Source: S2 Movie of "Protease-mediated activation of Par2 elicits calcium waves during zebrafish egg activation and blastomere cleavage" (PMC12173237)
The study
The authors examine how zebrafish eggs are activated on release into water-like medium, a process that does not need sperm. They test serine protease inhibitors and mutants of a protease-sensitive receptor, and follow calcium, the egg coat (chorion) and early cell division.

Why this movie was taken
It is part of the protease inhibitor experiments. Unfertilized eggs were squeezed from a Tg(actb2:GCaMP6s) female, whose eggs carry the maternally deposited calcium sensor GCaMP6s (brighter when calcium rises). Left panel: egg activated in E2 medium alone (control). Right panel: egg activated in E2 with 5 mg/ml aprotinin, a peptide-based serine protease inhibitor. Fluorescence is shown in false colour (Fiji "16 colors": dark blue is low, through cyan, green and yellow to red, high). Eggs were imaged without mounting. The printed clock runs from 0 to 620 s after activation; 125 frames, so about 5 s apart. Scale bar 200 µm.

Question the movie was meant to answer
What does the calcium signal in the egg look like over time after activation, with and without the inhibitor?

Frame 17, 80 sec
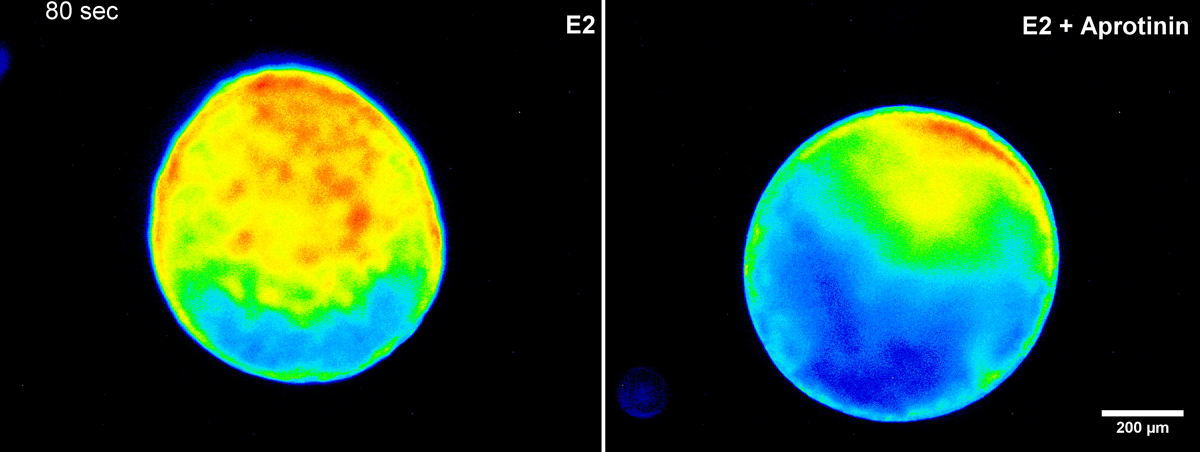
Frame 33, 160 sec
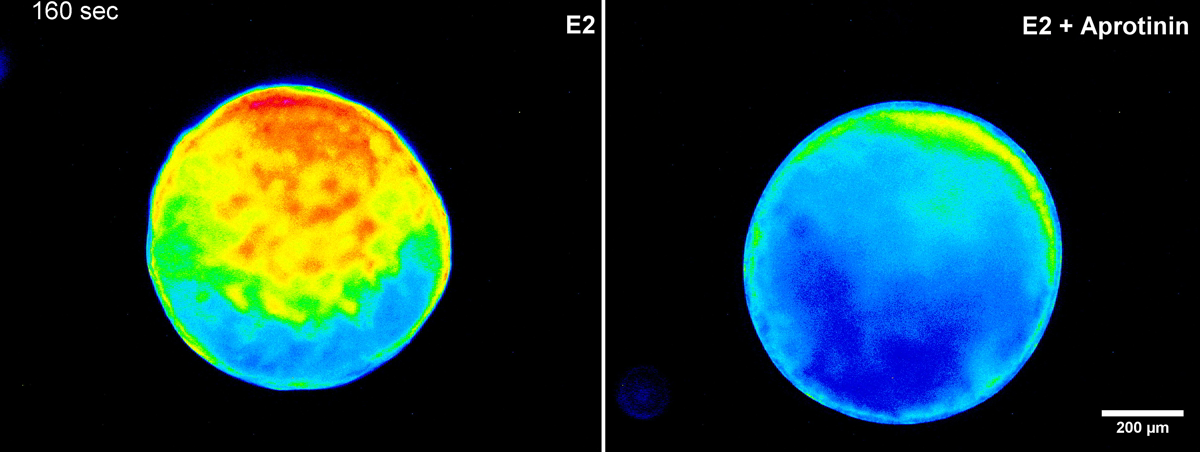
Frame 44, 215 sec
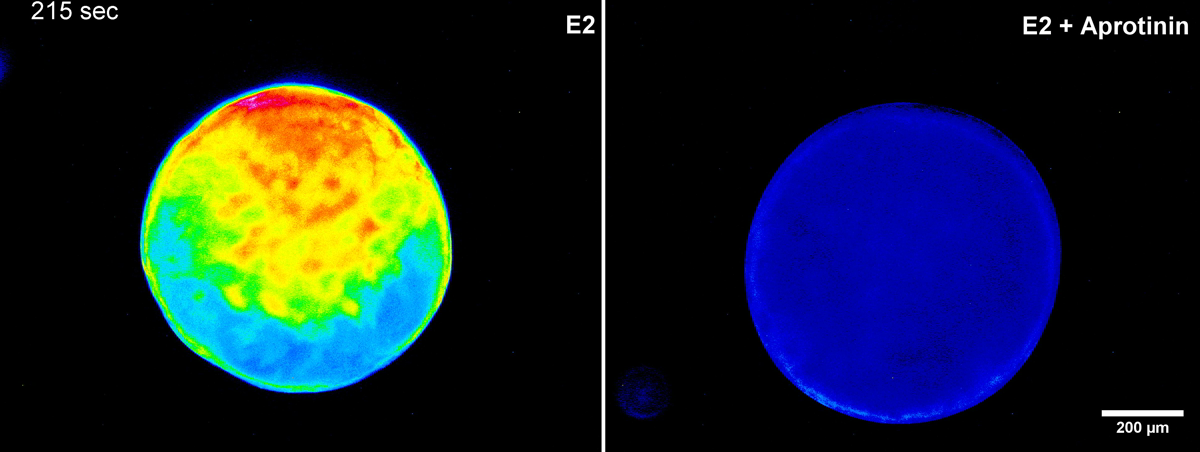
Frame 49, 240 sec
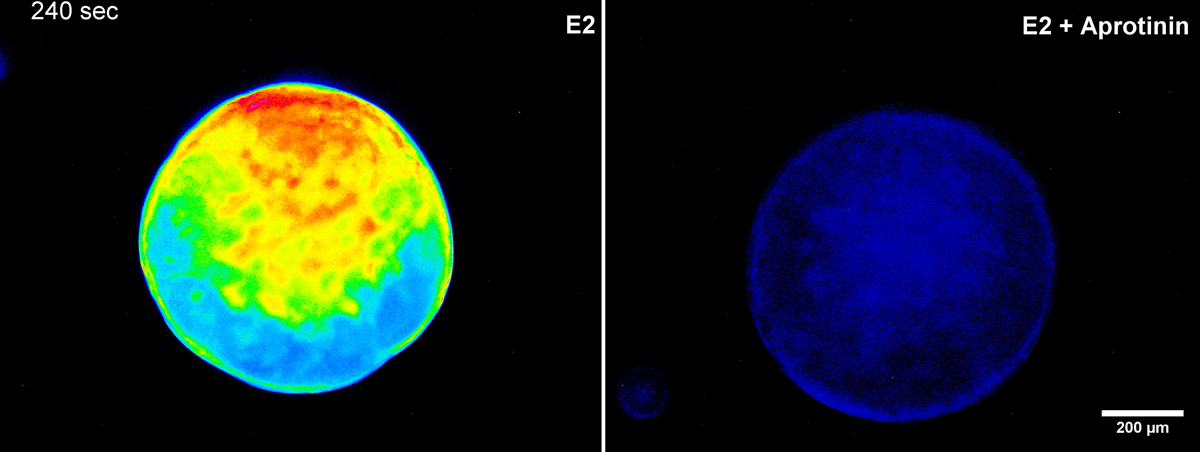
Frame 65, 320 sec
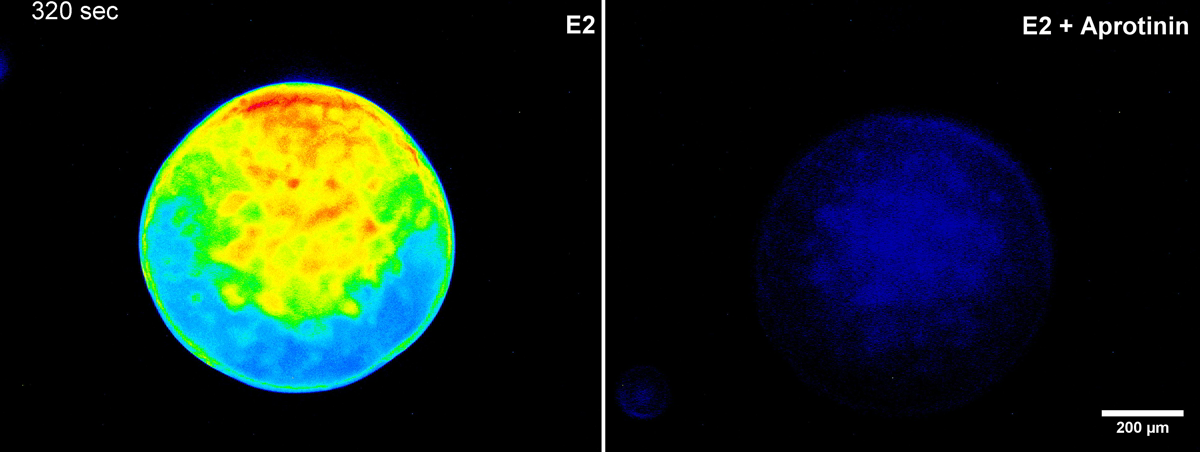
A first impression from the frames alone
The collapse undershoots the starting level everywhere, including regions that never rose strongly. In the frames, signal falls steeply from about 155 to 215 s, then to near background, well below clock zero in both the arc half and the weak half. Ending an early transient explains the fall, but the undershoot needs more. The first frame may already have been elevated, clearance may overshoot, or fluorescence may drop through cytoplasmic acidification (GCaMP is pH sensitive), sensor leakage or loss of viability. The last options would change how the inhibitor result is read.

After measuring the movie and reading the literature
Dark end state is probably near rest level
The inhibitor-treated egg does end much dimmer than in the movie's first frame, but filming began after calcium had already risen, so this is probably a return towards rest; that egg has no resting image, so a small true undershoot cannot be excluded.

The decisive test, a resting image of the same aprotinin egg, does not exist, so the cause below is inferred. The fall itself is plain. Whole-egg brightness goes from 46.8 display units at clock 0 to a peak of 87.8, then 18.3 at 215 s and 6.7 at 300 s. The half that barely rose also falls, from 50 to under 4, and practically every pixel ends below its first-frame value.

The first reader proposed several causes. The best supported is that the first frame was already raised. This egg gains 11 units in the first five seconds. The authors told reviewers that movies begin about 30 s after exposure because the microscope had to be refocused. S1 Movie shows two eggs before activation, both dim, at roughly a fifth of their later peak on its display scale, and already much brighter when filming resumes.

Eggs whose transient ends should then fall below clock 0 with or without inhibitor. In S2, S3, S6 and S7 they do, 8 of 8 eggs, including 4 of 4 uninhibited. The published mean curves show it too. The depth differs, however: aprotinin, benzamidine and severe-mutant eggs end at 4-15% of their start, controls at 32-88%, most of them still falling. Return to rest sooner, after a shorter transient, would explain this, but so could an additional loss in eggs that fail to activate.

Other evidence is mixed. A fluorescent disc in the medium loses 84% over the movie, as much as the egg, so some bleaching or drift is present. But its steps do not appear in the egg, and during the collapse it loses about 18% against the egg's 84%. Light, focus and bleaching therefore do not make the collapse, though they could add to the final depth. No leak halo is visible above the clipped display floor, and IP3 or ionomycin reactivates benzamidine-arrested or par2a-mutant eggs. Nobody shows that for aprotinin eggs after the collapse, and pH was not measured.

So a modest undershoot below true rest, acidification or leak remains possible but is not required. The accelerating shut-off, half complete at 173-210 s with the rim last, is seen in one egg, while the four-egg mean in Fig 1E declines more slowly. The result is ordinary: the decline is plotted in the paper and the late start is admitted in its reviewer file. Clock 0 should not be used as a resting baseline in these movies. The conclusion of a shorter, weaker transient is not changed.

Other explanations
1. True undershoot below rest through strong clearance (about 8%). For: accelerating fall, centre/rim ratio 12.4/3.2 steeper than in the S1 pre-activation eggs (27/18, 21/12). Against: rim is clipped by the display floor; no baseline. Untested.
2. Acidification dimming GCaMP (about 4%). For: sensor is pH sensitive (established knowledge). Against: not needed, since controls also end below clock 0. No measurement here tests pH.
3. Sensor leak or loss of viability (about 4%). For: the deepest falls are in inhibited and severe-mutant eggs, the ones that fail to activate; S1 shows slow loss before activation (19.4 -> 16.7 in one egg). Against: no halo above the display floor, stable residual for 5 min. IP3 reactivates benzamidine-arrested eggs (n=44); ionomycin (n=17) or IP3 (n=84) rescue severe par2a mutants. None is an aprotinin egg after collapse; a dilute leak would be clipped.
4. Bleaching, focus or lamp as main cause (about 4%). For: external disc loses 84% overall, and S3's disc fades to 0 while its egg is still bright, so some bleaching or drift occurs. Against: disc steps do not appear in the egg, and the disc loses only 18% during the collapse.

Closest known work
Nearest, opened: PMC12173237 (source). Same experiment and same decline plotted, and a reviewer reply that filming began late; what is left is only the explicit statement that clock 0 cannot serve as baseline and the per-region numbers. PMC12176225 (Primer, opened at search words): describes the Par2-triggered wave; nothing found on undershoot. Seen in search only, not opened: PMC7815594 (negative deviations from calcium baselines in neurons; other system, similar caution) and PMC10655868 (C. elegans fertilization calcium wave). Lee et al. 1999 is known only from citations.

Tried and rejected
External disc as bleaching/focus reference: clears the collapse window only, not the whole movie. Repeated frames: none (15). Leak halo: none above the floor, but weak because clipped (24). Effect specific to inhibitor: rejected, 4 of 4 controls also end below clock 0 (37). Numeric comparison of late S2 with S1 rest: abandoned, display ranges differ. S1 fitted the standard colour map badly (residual 26) and was decoded from its own colour bar (residual 1.9).

